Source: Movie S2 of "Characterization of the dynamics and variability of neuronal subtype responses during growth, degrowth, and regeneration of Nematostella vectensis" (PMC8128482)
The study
The authors follow adult polyps, using a transgenic line (NvLWamide-like::mCherry) that labels some types of neuron, through periods of feeding, starvation and regeneration after cutting. They count neurons and test behaviours.

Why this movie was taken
It belongs to a touch test ("poking assay") done on the same animals before and after starvation. This polyp had been starved for 7 weeks; Movie S1 shows the same individual before. The animal is awake (no paralytic) in a dish of medium under a microscope. Once its tentacles had relaxed, a toothpick was slowly brought in and its tip touched to the oral region (the mouth end, ringed by tentacles). Each animal was tested three times; which trial this is, is not stated. Single greyscale view, no fluorescence shown. The genotype of this individual is not stated. The caption gives 6 s at 3 frames per second, but does not say whether that is the recording or the playback rate. No clock or scale bar.

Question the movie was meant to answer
What, if anything, does a polyp starved for 7 weeks do when its oral end is touched?

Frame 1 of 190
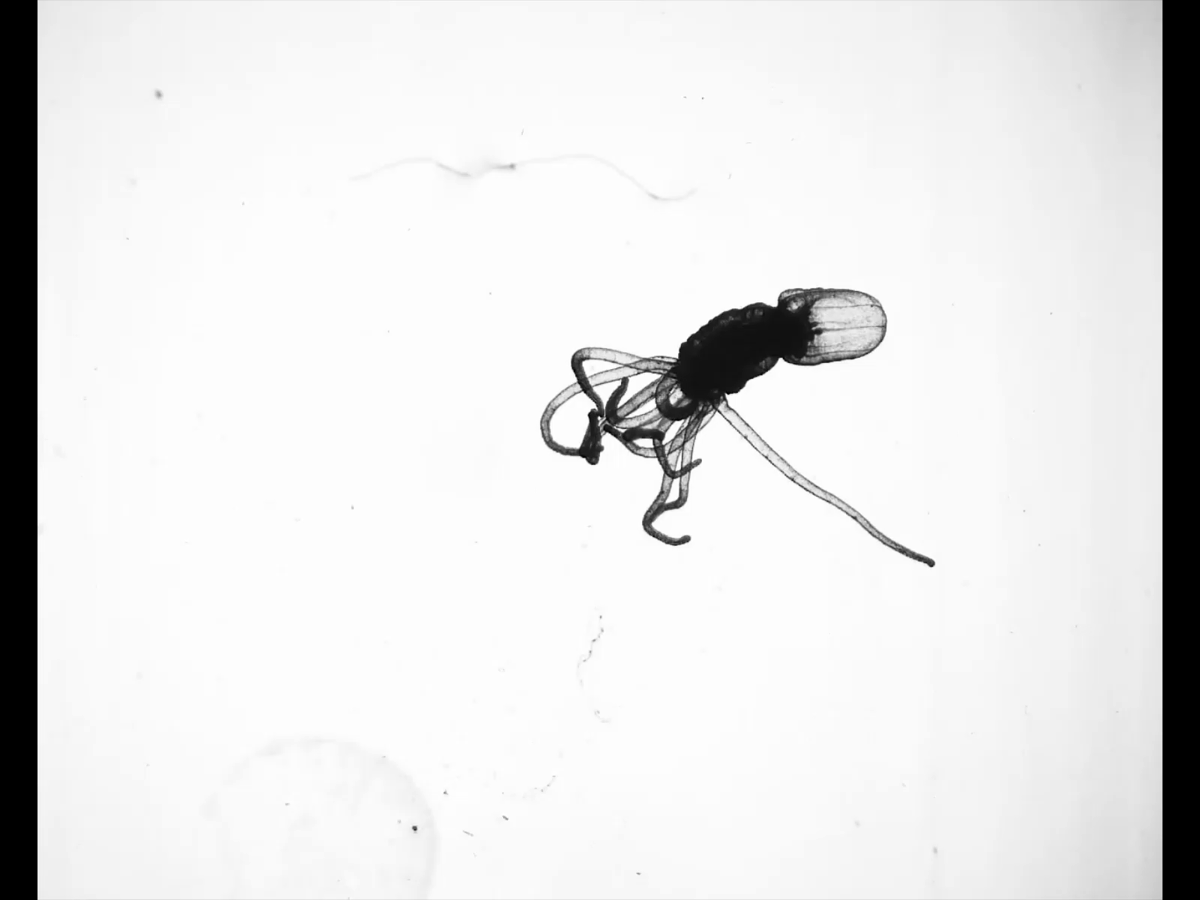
The animal is a *Nematostella* polyp, a two-layered, water-filled tube with a single opening, the mouth, ringed by hollow tentacles. Muscle cells in its layers move it by working against the fluid in the gut cavity: longitudinal muscles in the outer layer of the tentacles and in the eight mesenteries shorten it, while ring muscles, which are epitheliomuscular cells of the inner layer, narrow and lengthen it (PMC4088927). A diffuse nerve net with no brain links sensory cells to these muscles. In fed anemones, touch near the mouth typically makes the tentacles and oral end retract. The poke asks whether sensing, conduction and contraction still work after 7 weeks without food; in other work, starved polyps shrink and lose many of their cells (PMC11267454).

The polyp is at rest, with no toothpick in view. Its tentacles are long, thin and translucent, so their longitudinal muscles are largely relaxed and fluid is holding them open; the denser tips may reflect packed stinging cells or thicker, less stretched tissue. The column is not uniformly relaxed. Its oral part is opaque and wrinkled, suggesting shortened wall folded around the pharynx and mesenteries, whereas the aboral end is inflated and clear enough to show lengthwise lines, probably mesentery attachments. The narrowing between them could be a peristaltic constriction, but one frame cannot show whether it travels.

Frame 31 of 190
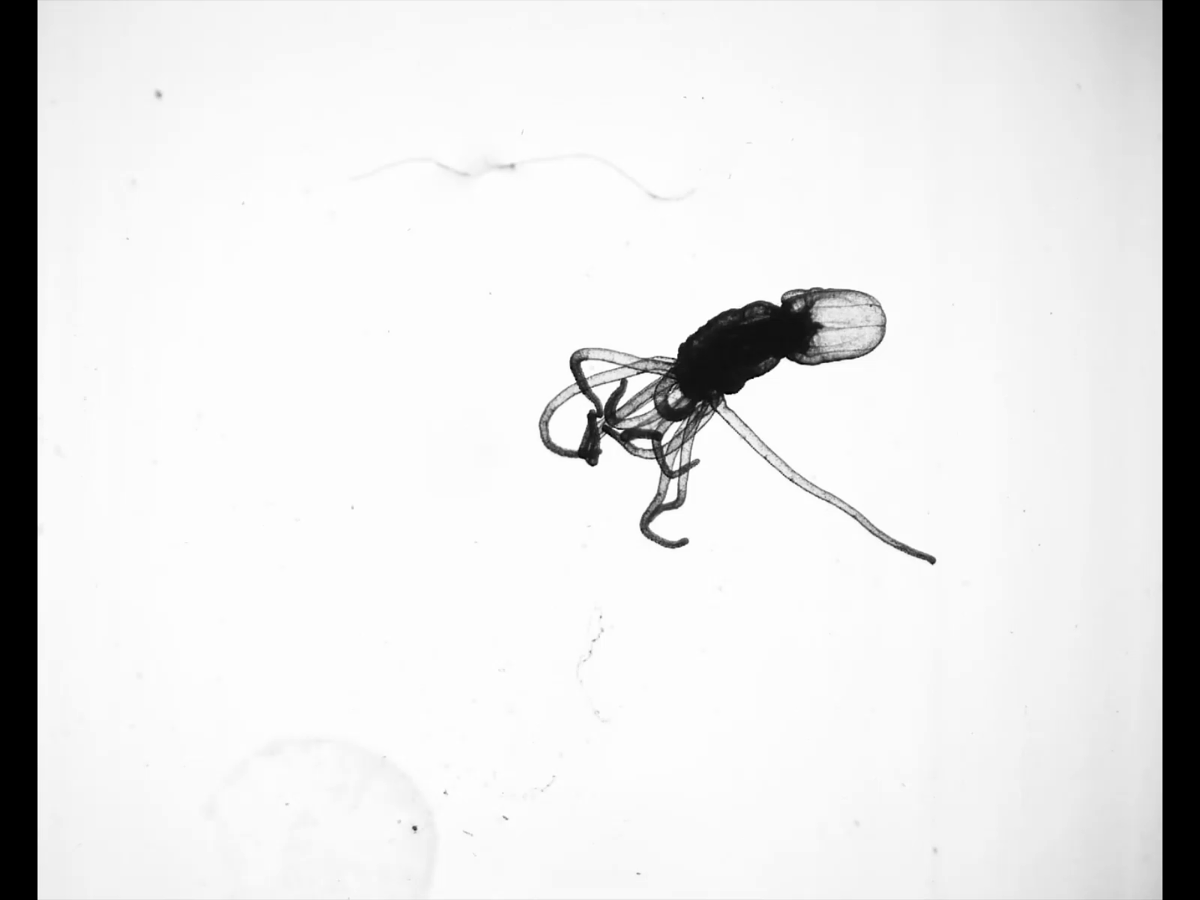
The polyp's tentacles stay at rest with no toothpick yet in view, while a constriction creeps slowly along its column. The tentacles remain long and fluid-filled, and their tips shift only slightly, with no shortening or thickening of the kind a longitudinal muscle contraction would produce. These small shifts could be weak muscle activity or passive drift in the water. Without spontaneous retraction here, a sharp shortening after contact would be easier to attribute to the touch.

The narrowing between the wrinkled oral part and the inflated aboral end moves step by step toward the aboral tip, closing about 4% of the distance. The tip itself and a dark speck on the aboral wall stay where they were, so the animal is not simply sliding or tilting. Ring muscle is probably contracting ahead of the narrowing and relaxing behind it, as in a slow peristaltic wave. Such a wave would show that spontaneous column activity continues after 7 weeks without food. The true time between images is unknown, so its speed cannot be given.

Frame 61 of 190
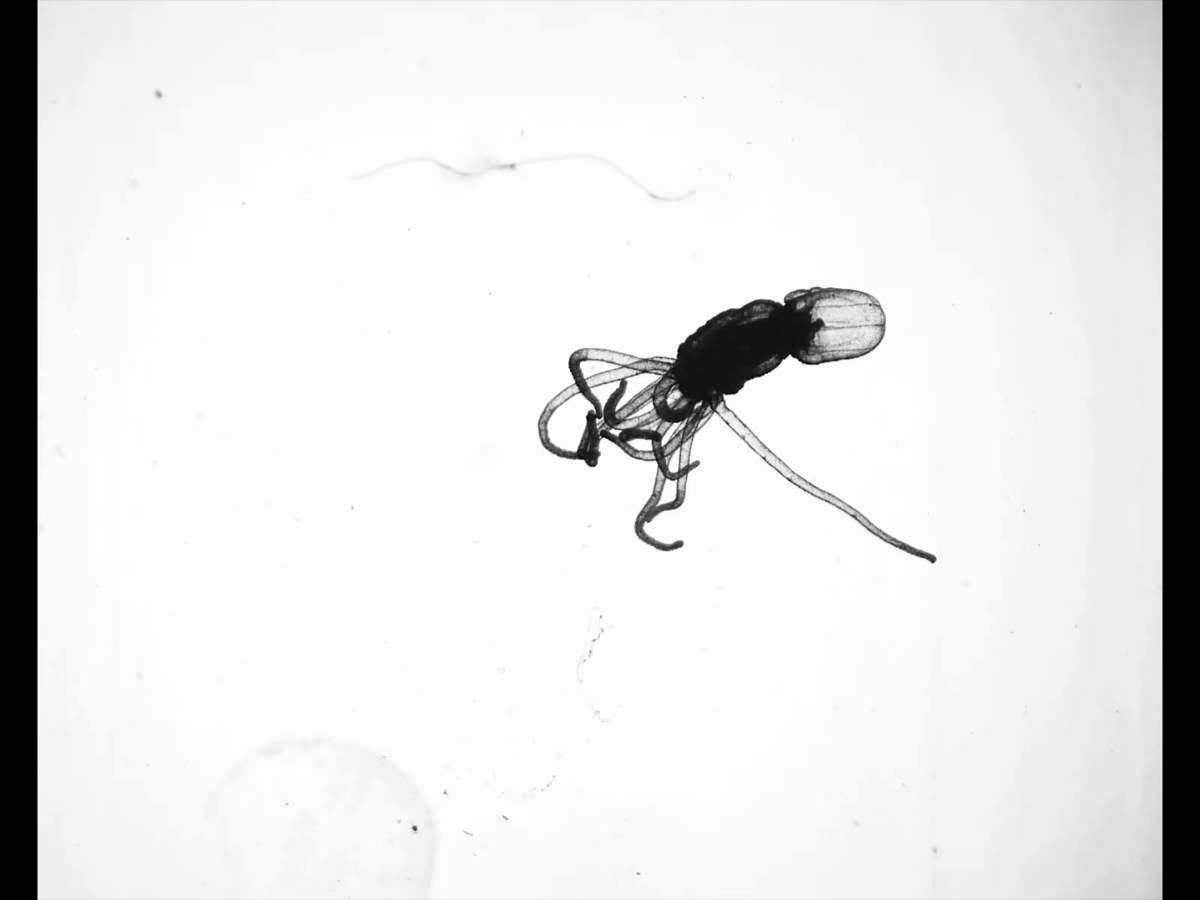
The polyp is still unstimulated, and the constriction in its column keeps advancing toward the aboral tip while its tentacles rest. The narrowing closes about a further 6% of the distance to the tip without changing its width much, and the clear wall just on its oral side bulges slightly more. The aboral tip and the marks on its wall do not move. This steady, one-way progress fits a slow peristaltic wave of ring muscle contraction better than a held muscle tone, and it suggests that a little gut fluid is being shifted toward the mouth.

One tentacle with a hooked tip creeps slightly sideways while keeping its length and width. The other tentacles barely move, including the longest and straightest one. A water current would probably have shifted its free neighbours as well, so weak longitudinal contraction along one side of this tentacle is a reasonable guess, though gentle drift of a loosely held tip remains possible. Either way, nothing resembles a coordinated withdrawal, so the baseline is quiet for the tentacles but not for the column.

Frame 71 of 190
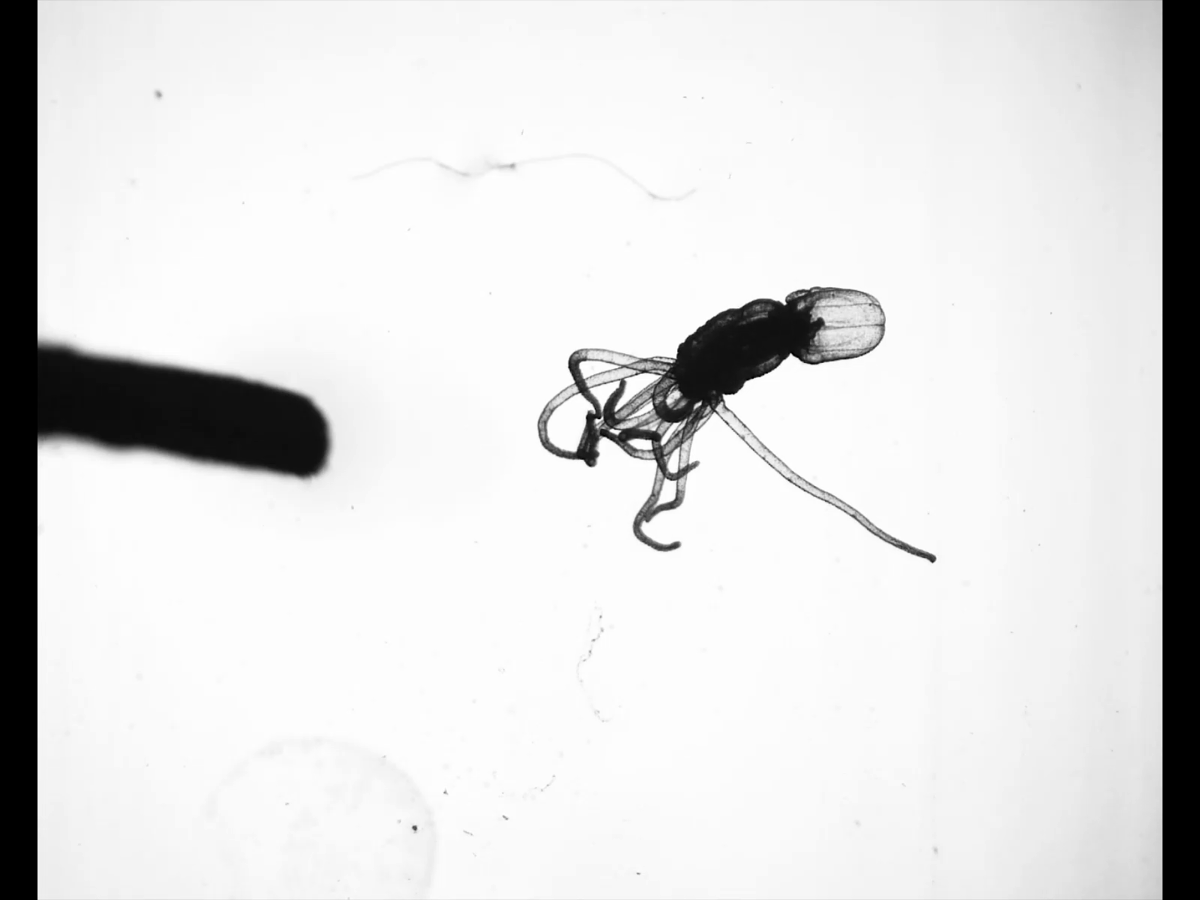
The polyp does not visibly respond to the toothpick's approach. The tip has come in on the tentacle side and is roughly one column length short of the nearest tentacle, so there is no contact yet. The tentacles keep their length, thin walls and bends, so no withdrawal has begun. The column's constriction continues its slow creep toward the aboral tip at about the same pace, so the approach has not visibly interrupted that activity either.

The approach is not necessarily silent to the animal, because a moving object pushes water ahead of it. From other work, *Nematostella* tentacles carry ciliated mechanosensory hair cells, which they need for a normal touch response (PMC8846589), and their stinging cells also bear mechanosensitive cilia. Any water movement reaching these cells was probably too weak to trigger them, or their signals stayed too local to recruit the longitudinal muscles. This says little about starvation, since a fed polyp might also ignore a slow, distant object. It does mean that a contraction after contact would be easier to credit to touch than to the approach.

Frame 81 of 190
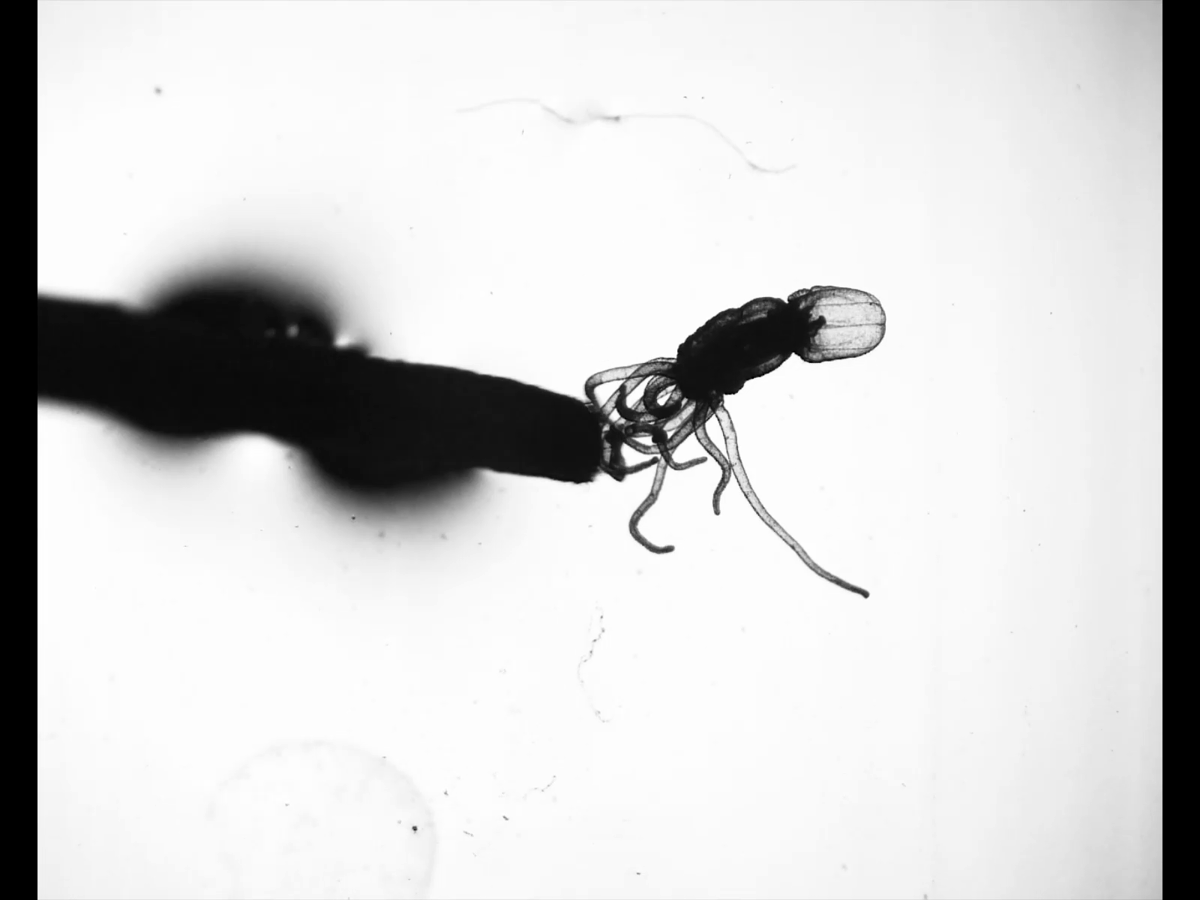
The toothpick has reached the outer tentacles but not the mouth, and the polyp shows no coordinated withdrawal. The nearest tentacles are bent back toward the mouth and bunched against the tip, yet they stay slender and partly translucent, so pushing explains this better than strong longitudinal contraction. Overlap in this flat view makes contact likely, though not certain for every tentacle.

The longest tentacle, on the far side and clear of the toothpick, swings inward with no measurable loss of length. A loose thread elsewhere in the dish has been carried the opposite way, along the toothpick's direction of travel. Simple drift with the push therefore does not explain the swing, but a return eddy could, as could one-sided muscle contraction.

The column keeps its place and its inflated aboral end, with the constriction only slightly farther along, so the mesentery muscles have not visibly shortened it. In other work, wild-type young polyps contract individual tentacles when these are touched, and stronger or repeated touch recruits the column (PMC8846589). Even that local contraction is not visible here yet, but this cannot be called a starvation defect, because a response may simply lag the first contact.

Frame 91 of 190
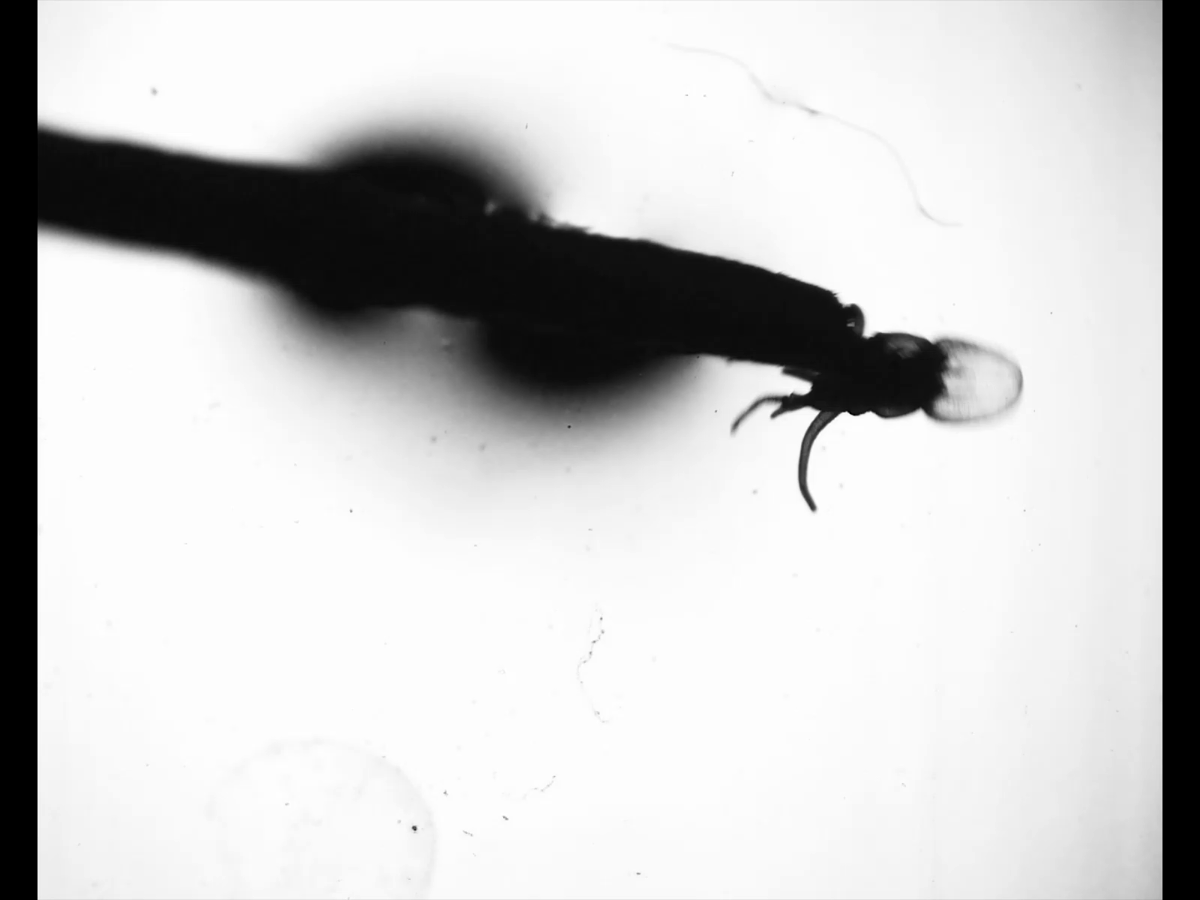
The starved polyp now withdraws its tentacles as the toothpick is driven into its oral end, so touch can still reach and activate its muscles after 7 weeks without food. The longest exposed tentacle is about 60% shorter than the longest one in the previous image. Whether it is that tentacle or a neighbour cannot be told, but nothing of the earlier length is left in view. It is also much denser, though not clearly wider. Tilt toward the viewer or overlap could hide some length and add some density, but would not easily explain so large a change. Longitudinal muscle contraction probably drives this; losing length without widening means losing volume, so fluid has probably been squeezed from the tentacle's hollow core into the gut cavity. Several other tentacles are short stubs or hidden behind the toothpick.

Sensory cells have probably recruited these muscles through the nerve net, though direct contact with several tentacles could also explain the spread. The withdrawal falls between two successive images, so its delay and speed cannot be read.

The toothpick has pushed the whole polyp along, so its displacement is not escape. The oral column looks shorter and more compact, but compression and overlap prevent crediting this to the mesentery muscles. The aboral end remains inflated, so contraction has not visibly emptied it.

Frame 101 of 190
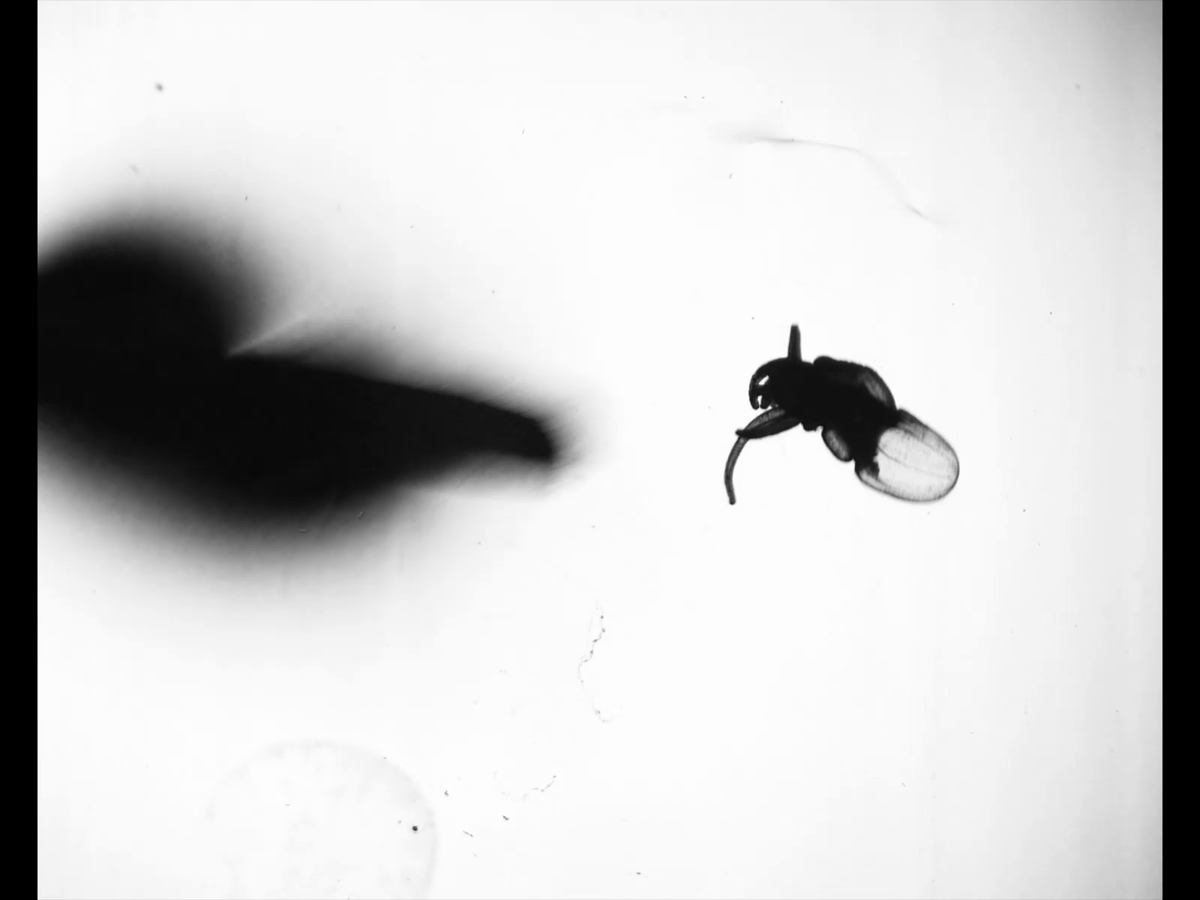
The polyp holds its tentacle withdrawal after the toothpick has pulled away, so the shortening is not simply tissue pinned or squashed by the tip. The exposed tentacles are mostly short, dense stubs or tight curls, which fits continued longitudinal muscle contraction, although elastic re-extension and refilling with fluid would also take time. The response is uneven: one tentacle, or two overlapping, still reaches well away from the mouth with a thick base and slender outer part.

The oral column also looks compact without the toothpick pressing on it, making mesentery muscle contraction more plausible. The clear wall beside its dark core, only faintly raised before the touch, now bulges as distinct pockets, probably where gut fluid distends the wall between mesenteries. The aboral end is about a tenth broader than before contact. Fluid squeezed from the tentacles has probably spread into the column and aboral end rather than leaving by the mouth, though tilt could add to the change.

The whole polyp has turned and shifted toward the retreating tip. The wake probably carried it, or its tentacles briefly stuck through discharged stinging cells; this is not evidence of locomotion.

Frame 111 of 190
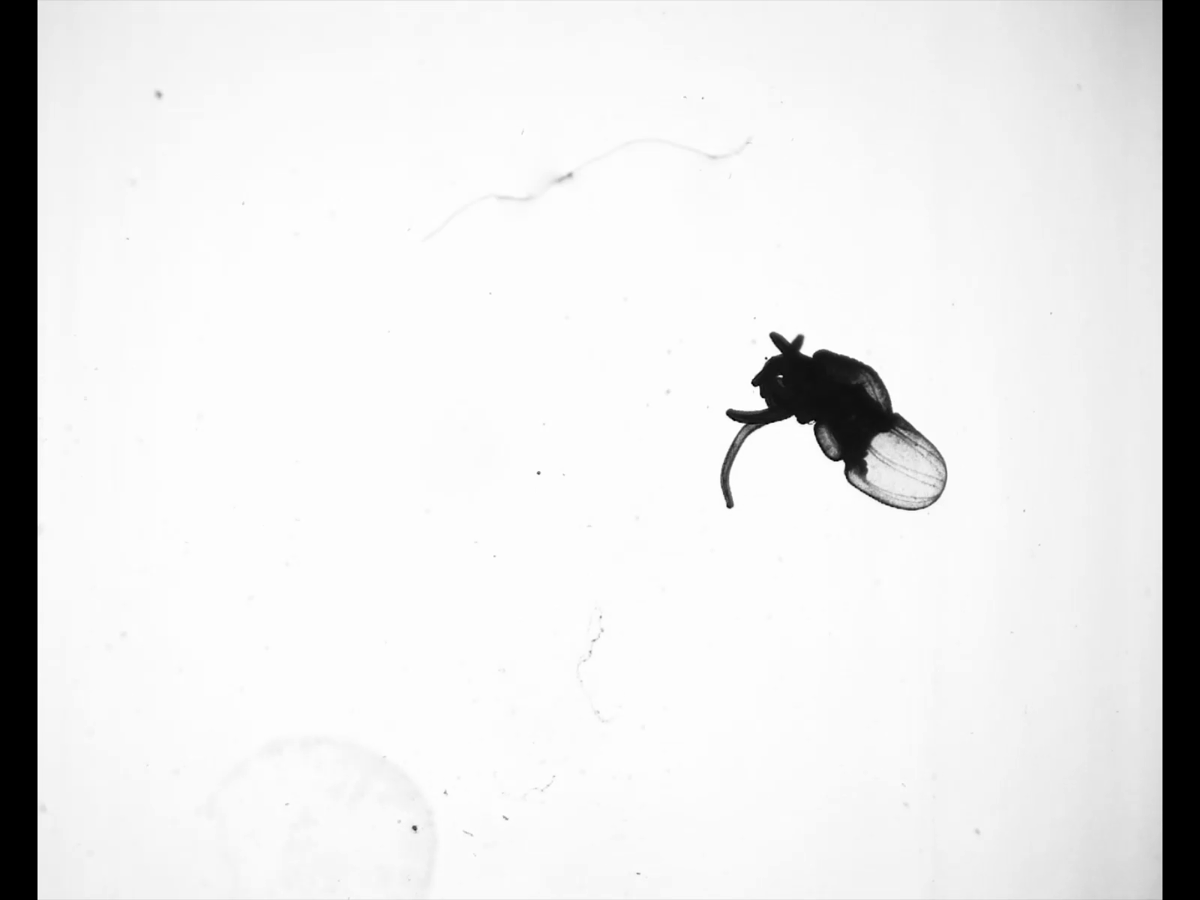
The polyp stays contracted with the toothpick now out of view, so the withdrawal outlasts both contact and the tip's visible retreat. Most tentacles remain short, thick and dense, and the oral column is still compact, which fits continued longitudinal muscle activity. Slow elastic recovery and refilling could also keep the tentacles short, and nothing yet shows them re-extending.

The apparent thick-based tentacle from the last note now separates into two: a short, dense one and a longer, slender one that still lets light through. The neighbouring stub likewise resolves into two crossed stubs. The slender tentacle is the longest left, but its visible part is well under half the length of the longest resting tentacle, and its hidden base would not make up the difference. If it is that same tentacle, it has withdrawn strongly too and looks long mainly because it started long. Excitation may still have reached it less than its neighbours. The same animal's fed recording also shows stubs beside longer tentacles after the poke, so unevenness is not a sign of starvation.

The aboral end remains inflated, with its constriction where it was, and more of its lengthwise lines, probably mesentery attachments, are visible. The body has probably rolled slightly as the water settles, which could also have helped separate the overlapping tentacles.

